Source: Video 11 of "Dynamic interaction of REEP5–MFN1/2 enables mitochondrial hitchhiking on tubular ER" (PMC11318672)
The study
The authors ask whether REEP5, a protein that shapes tubular endoplasmic reticulum (ER), and the mitochondrial proteins mitofusin 1/2 (MFN1/2) act together, and whether this affects where mitochondria lie and how they move in cultured cells.

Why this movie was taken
It belongs to a set comparing mitochondrial movement before and after doxycycline-induced expression of different REEP proteins. Here the induced protein is mEmerald-tagged REEP5 mutant #2, with point mutations in two C-terminal domains (cAPH and CTH). Live human U2OS cells also carry HaloTag-MFN2 (red, marking mitochondria) and BFP-KDEL (ER); only red is displayed. Left: before mutant expression ("- REEP5 mutant2"); right: after ("+ REEP5 mutant2"). The caption says one cell, but the outlines differ, so whether both panels show the same cell is unsure. Doxycycline (200 nM) and Trolox (5 µM) were added before imaging. Laser-scanning confocal, one frame per 15 s, printed clock 0 to 585 s in each panel, played at 3 frames/s. White arrowheads are the authors' marks for directional movement. Scale bars 5 µm.

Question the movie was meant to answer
Does directional movement of mitochondria differ before and after expression of this REEP5 mutant?

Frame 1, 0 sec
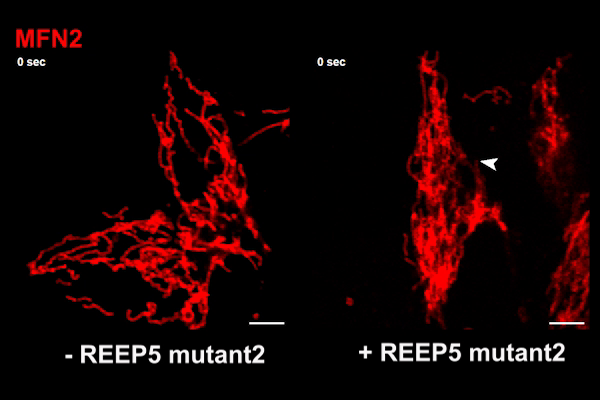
Mitochondria in these U2OS cells form a branching tubular network, outlined here by HaloTag-MFN2, a GTPase of the outer membrane that drives fusion. In mammalian cells generally, Miro and TRAK adaptors couple mitochondria to kinesin and dynein for runs along microtubules, while contacts with the ER help set where they sit, move, divide and fuse. REEP5 curves ER membrane into tubules, so it could link ER shape or ER motion to mitochondria through mitofusins. The experiment asks whether directional movement differs once a REEP5 mutated in two C-terminal domains is expressed; the ER and the mutant itself are not displayed.

At the start, both networks are well fused rather than fragmented. Before induction, long tubules extend into the cell's arms and close to their tips, around mitochondria-poor spaces, one of which may hold the nucleus. With the mutant, tubules pack densely along the long axis of a spindle-shaped cell, and a thin strand skirts its side near the arrowhead, where the authors flag directional movement. The denser packing may simply reflect cell shape, since the panels may show different cells, so it cannot yet be credited to the mutant. One frame shows arrangement, not motion; the arrowed strand is the place to watch.

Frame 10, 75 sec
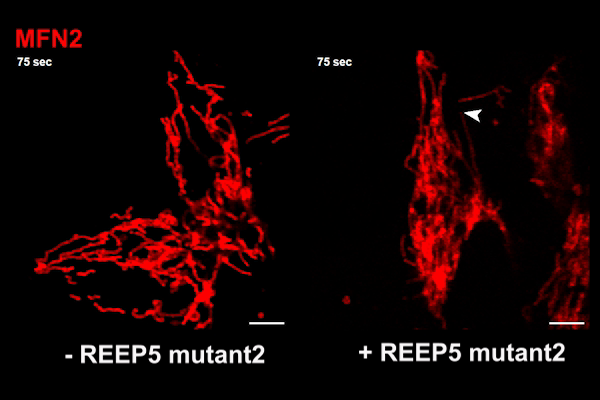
With the mutant expressed, the arrowed mitochondrion is drawn out into a thin tubule, its leading end travelling toward the upper end of the spindle-shaped cell while its base stays with the dense cluster beside the cell. The tip covers roughly 7 µm in 75 s, pausing between 15 and 30 s and advancing fastest in the last interval. A narrow, nearly straight tubule with an advancing tip suggests pulling on a microtubule, probably by kinesin or dynein; in other cells kinesin-1 can pull such tubules from mitochondria. A moving ER tubule could also carry the tip, which MFN2 alone cannot distinguish.

Directional extension is not unique to the mutant condition: before induction, an unarrowed thin tubule shoots a few micrometres from the junction of the arms by 30 to 45 s, then retracts slightly by 75 s. Elsewhere both networks mostly wriggle in place, so a mutant effect is not yet established.

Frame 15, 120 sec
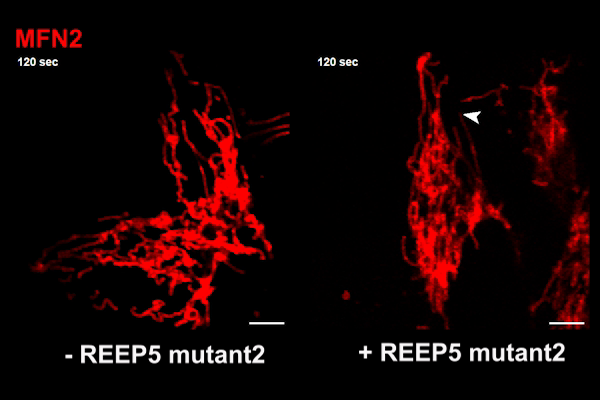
Directional extension is now clearest before induction, where two thin tubules are pulled out in the upper arm. One rises from the junction of the arms, still at 90 s and then advancing about 4 µm by 120 s, until it meets or nearly meets a tubule coming down from above. The other turns at the arm's far end and runs down its outer edge, gaining between 5 and 6 µm from 105 to 120 s. That is about 0.13 and 0.37 µm/s, within the range known for microtubule motors. No fragment is visible in the second tubule's path beforehand, so joining one is less likely, though it could have lain out of focus. Contact alone does not show fusion.

With the mutant, the arrowed tubule stops making net progress. Its tip slips back about 1.4 µm by 105 s and regains most of this by 120 s, while a shorter tubule beside it reaches out by 90 s and slips back at the same moment. Their shared setback suggests a common carrier, perhaps a moving ER tubule, or motors losing and regaining their grip; it does not suit a firmly anchored tip. A short branch also emerges from the cluster at its base. So the uninduced mitochondria are at least as mobile here. The brighter mass in the upper arm at 120 s more likely reflects a focus shift than added MFN2.

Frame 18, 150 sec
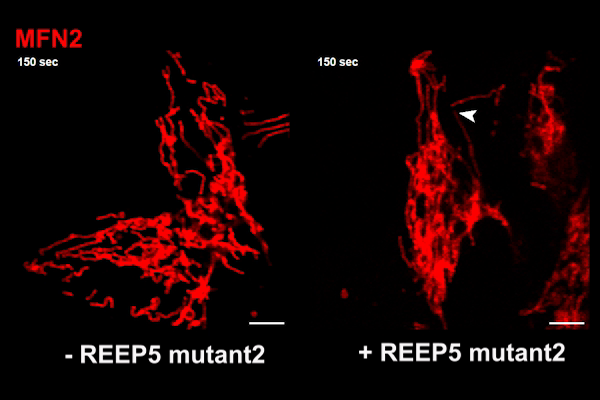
Before induction, mitochondria switch direction rather than continue outward. The tubule that rose from the junction of the arms loses its approach to the tubule above, so that near-contact did not produce a lasting link. Its tip bends sideways by 135 s and then gains about 2 µm, arching until it meets or almost meets the strand along the opposite edge of the arm. A motor switching to a crossing microtubule, or a moving ER contact, could turn it this way; fusion remains unproven. The outer-edge extension is gone by 135 s, leaving a curled, shorter tubule, as if its tip lost its pulling force or anchor, though it may have left focus. The bright mass resolves into separate tubules, consistent with a focus change.

With the mutant, the arrowed tubule holds its length, while a separate tubule beyond it advances about 1 to 1.5 µm, bringing their tips close together. Short directional extensions therefore still occur, but larger redirections are seen before induction.

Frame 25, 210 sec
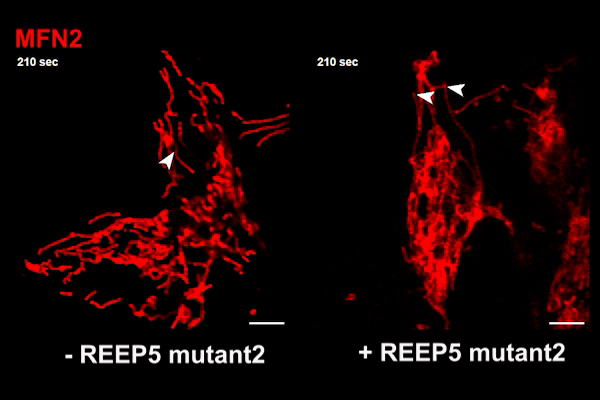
Mutant-expressing mitochondria now make their longest runs of this stretch, weakening my earlier contrast in favour of the uninduced panel. The original arrowed tubule resumes growing, adding between 4 and 5 µm until its tip meets or nearly meets a cross-strand near the cell's upper end. Its pause was therefore a reversible stall. It slides past the neighbouring tubule that had approached it, leaving that tubule's end against its side. A second tubule grows from the shoulder of the main mass: between 2 and 3 µm by 180 s and little more by 195 s, when its tip almost touches the lower end of a strand hanging from the upper group. By 210 s the two form one continuous line, with a tip lying beside it almost 6 µm farther up. Either the tip surged along the strand at about 0.4 µm/s, as motors re-engaging or a sliding ER tubule could do, or the two simply joined end to end.

Before induction, the arched tubule no longer reaches the junction, and its trailing end follows its tip up the arm by about 3 µm. The whole piece is thus being transported, probably after detachment or fission that the frames do not resolve. The strand along the arm's edge also comes free: its lower end parts from the network and by 180 s reaches outward from the junction for about 3.5 µm.

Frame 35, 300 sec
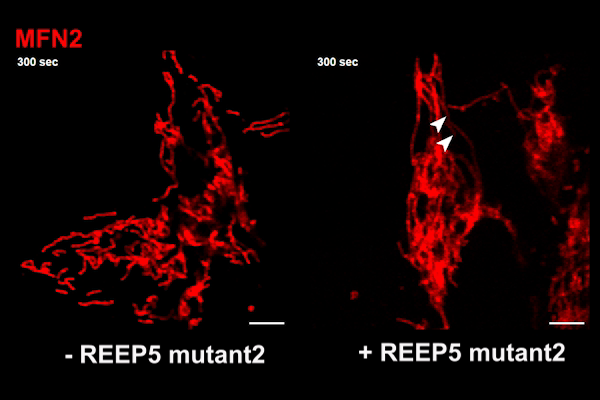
Mitochondria in the mutant-expressing cell are being drawn into long parallel tracks rather than stopping moving. The tubule from the shoulder of the main mass is continuous with the group at the cell's upper end by 225 s, so its tip can no longer be followed. The original arrowed tubule creeps on by only about 2 µm from 210 to 270 s, far slower than its earlier surges. By 300 s several strands run side by side between the main mass and the upper end, where the compact cluster has opened into two prongs, probably along bundled microtubules. Newly arrowed tubules there head back toward the main mass: by 285 s a free lower end emerges about 3 µm below the crossing with the original tubule, then creeps on by 300 s, though overlap hides which strand it belongs to. Farther out, a tubule from the neighbouring cluster lines up with the thin cross-strand by 255 s; fusion is unproven.

Before induction, the transported piece curls into the edge cluster by 240 s and is no longer separate, its run apparently over. The freed tubule at the junction of the arms meanwhile reaches about 2 µm farther from 225 to 255 s, then draws back slightly by 300 s. Both conditions therefore still show directional runs, some ending among other mitochondria.

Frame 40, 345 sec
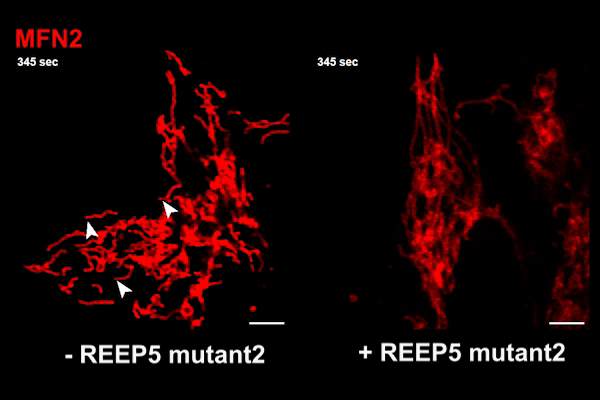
Before induction, the mitochondria the authors now mark are pulled and bent locally rather than carried over distance. A tubule on the lower side of the wide arm advances its tip about 2 µm away from the network between 315 and 345 s, leaving a sharp bend, as if a motor or moving ER contact were pulling only its end. The tubule at the junction of the arms reaches out slightly by 330 s, then draws back about 1 µm and hooks, while the isolated rod only flexes. An unarrowed branch about 2 µm long appears from the lower cluster by 315 s, then stops.

With the mutant, the strand heading back along the tracks reaches the main mass by 315 s while still extending to the upper end, so it appears to lengthen toward the cell's centre rather than retract, although overlap leaves its identity uncertain. On the cross-strand, a knob near the tip is gone by 330 s and a small dot lies about 1 µm away, so a piece may have pinched off, or a separate mitochondrion may have moved clear. By 345 s the tip has withdrawn about 1 µm and hooks down onto that dot, perhaps through lost tension or renewed contact. The parallel tracks persist; dimming makes apparent thinning unreliable. Neither condition shows a clear loss of motility here.

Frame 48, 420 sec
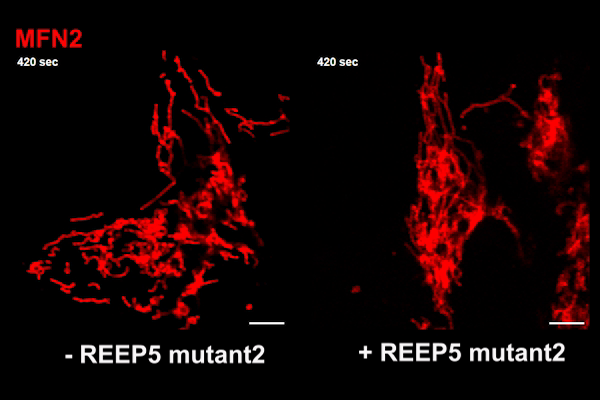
Before induction, directional pulling resumes. The hooked tubule at the junction of the arms straightens and reaches along a line to about 5.5 µm by 375 s, shortens by about 1 µm through 390 and 405 s, then lengthens to about 6 µm by 420 s. Its base stays put, so the force acts on the tip, and repeated reach and recoil suggests a motor or moving ER contact that slips and re-engages. The bent tubule on the lower side of the wide arm gains about 2 µm more by 390 s, until its tip meets a neighbouring strand. The isolated rod that earlier only flexed now travels whole, about 1.5 µm toward the wide arm's end. In the upper arm, a short mitochondrion near the tip stretches inward by 405 s and meets or nearly meets a strand below; fusion is unproven.

With the mutant, most parallel tracks persist and no arrowed run occurs. The outermost strand, however, parts from the upper group by 375 s and its free end draws back about 1 µm by 420 s, as if it lost its hold or underwent fission. The cross-strand's tip lets go of the small dot by 375 s; since the dot was already separate at 330 s, this parting need not be a new fission. Over this interval, then, clear directional movement is seen mainly before induction, but earlier mutant runs argue against a lasting loss of motility.

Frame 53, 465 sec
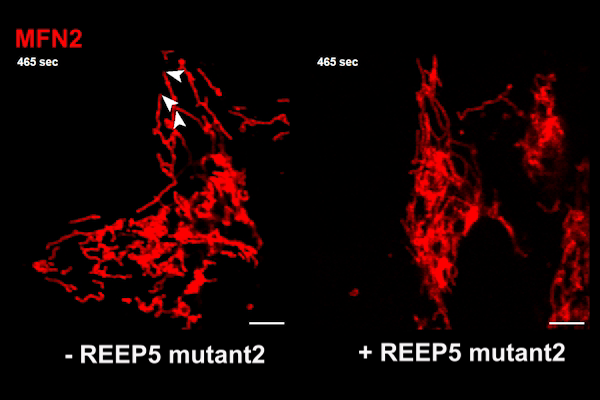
Before induction, mitochondria in the upper arm are pulled outward in a short surge. The arm's outer-edge tubule slips back slightly at 435 s, then advances about 2 µm toward the arm's end, almost entirely between 450 and 465 s. That is about 0.13 µm/s, slower than the fastest earlier runs. The strand beside it also reaches almost 1.5 µm farther in the same 15 s, but a small fragment lay just beyond its tip and is no longer separate, so it may partly have joined that fragment. Simultaneous movement suggests motors re-engaging neighbouring microtubules, though a moving ER network could carry both. A third arrowed tubule goes across the arm instead, reaching about 1 µm to touch or nearly touch the adjacent strand by 450 s. It stays there through 465 s, so a bridge may be forming, but fusion is unproven. The junction tubule adds about 1 µm, reaching 7 µm by 450 s, then holds, its repeated recoil having stopped.

With the mutant, the parallel tracks bow apart near the upper end and the cross-strand stays put, without a clear run. This second quiet stretch in succession hints at fewer runs late in the recording, but the earlier long ones still argue against blocked transport.

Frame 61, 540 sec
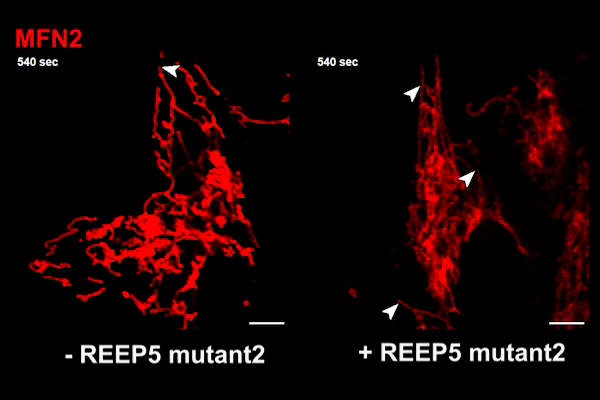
Mutant-expressing mitochondria resume directional runs, so the late decline I suggested does not hold. Along the outer edge of the main mass, the arrowed tip, probably that of the edge strand that had parted from the upper group, moves about 8 µm back toward the cell's upper end between 495 and 540 s, fastest after 510 s at roughly 0.2 µm/s, though overlapping tracks partly hide it. A thin tubule also grows sideways from the lower end, reaching past a small mitochondrion and gaining about 2 µm from 525 to 540 s. These speeds fit motors on microtubules, but ER towing remains possible. The arrowed strand beside the main mass barely moves.

Before induction, the outer-edge tubule advances about 2 µm more until its tip meets the neighbouring strand by 495 s, that strand having drawn back slightly at 480 s. By 540 s they separate: the outer-edge tubule draws back over 1 µm while its neighbour moves outward by a similar amount, so this contact produced no lasting link. The cross-arm bridge persists, making a true connection more plausible. The junction tubule recoils, re-extends by 525 s, then curls toward the network, so its recoil had only paused.

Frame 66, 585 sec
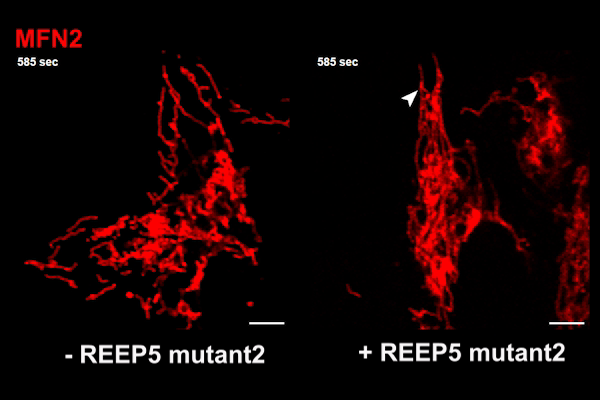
Mitochondria keep being pulled out and drawn back in both conditions. Before induction, the junction tubule that had curled toward the network straightens by 555 s, parts from it by 570 s, and withdraws about 2 µm by 585 s. An inner strand to the network also vanishes. Tension probably broke a loose contact, though fission or focus loss could look alike.

With the mutant, the thin sideways tubule holds until 570 s, then shortens by about 2 µm within 15 s, as if a motor or ER contact let go. The arrowed strand beside the main mass extends about 2 µm by 555 s, until its tip meets or nearly meets a strand arching out from the main mass's shoulder. At the upper end, the arrowhead shifts back about 3 µm, then mostly returns, suggesting reversal, though overlap hides the tip.

Directional movement thus continues after mutant expression, with no clear loss here. Different-looking cells, no wild-type comparison in this movie and an undisplayed ER leave open whether the mutant changes its frequency or mechanism.

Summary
Mitochondria in these U2OS cells form fused tubular networks that are continually pulled out, held and released. In mammalian cells generally, Miro/TRAK-linked kinesin and dynein, together with ER contacts, position mitochondria; microtubules, motors and ER are not shown here. In other cells, kinesin-1 (KIF5B) pulls thin tubules out of mitochondria, mostly from ER contact sites (PMC7478960). HaloTag-MFN2 reports only the mitochondrial outline.

With the mutant, a thin tubule extends about 7 µm from 0 to 75 s, stalls with a brief slip, then resumes by 210 s. Parallel strands link the main mass and upper end by 300 s. After quieter stretches, an arrowed tip moves about 8 µm from 495 to 540 s, and a sideways tubule recoils by 585 s.

Before induction, tubules extend in the upper arm around 120 s, and one arches at 150 s, then travels as a whole piece by 210 s. A freed strand at the junction repeatedly reaches and recoils, a rod travels by 420 s, tubules surge outward at 450–465 s, and the junction tubule withdraws by 585 s. Clear runs reach about 0.37 µm/s before induction and 0.2 µm/s with the mutant; a mutant surge near 0.4 µm/s at 195–210 s may instead be two tubules joining. These speeds fit motors on microtubules, though ER towing remains possible.

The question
The movie answers this partly. Directional movement clearly occurs in both conditions: with the mutant at 0–75, 150–210 and 495–540 s, and before induction at 105–120, 345–420 and 450–465 s. The authors' arrowheads, counted over all time points, are nearly equal (43 before, 45 with the mutant), and quiet stretches alternate, so I see no clear loss or gain of directional runs. In their companion REEP5 movie the marks rise from 22 to about 78 after induction. The mutant cell therefore lacks the increase seen with REEP5, which suggests that the mutated domains matter, but this rests on one recording each and on marks the authors chose. A modest change in run frequency, length or direction could be missed. The panels may show different cells, dense overlap hides many tips, and the mutant's expression is not displayed.

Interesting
1. The mutant cell's arrowed tubule stalled, slipped back about 1.4 µm at 105 s together with a neighbour, regained most of it, then grew again (75–210 s). A shared ER tubule, or motors losing and regaining grip, could explain this. The stall and slip are fairly certain, the cause is not. Imaging ER and microtubules together, with brief nocodazole treatment or motor knockdown, could separate these.

2. Before induction, tubules approached or touched and then parted (120–150 and 495–540 s), whereas a cross-arm bridge formed around 450 s persists at 585 s. Contact may often fail to become fusion. I am moderately sure of the contacts, but not of fusion. Photoactivated matrix GFP spreading across the bridge would test it, with MFN1/2 loss as a control.

3. Long parallel strands occupy the mutant cell's upper end from 300 s, where earlier strands were fewer. The outermost one parts from the upper group by 375 s, and what is probably the same strand regrows toward the upper end at 495–540 s. They may follow bundled microtubules, but cell shape or focus could contribute, and a mutant effect is a guess. Imaging microtubules in the same cells before and after induction, on shape-controlling micropatterns, would test this.

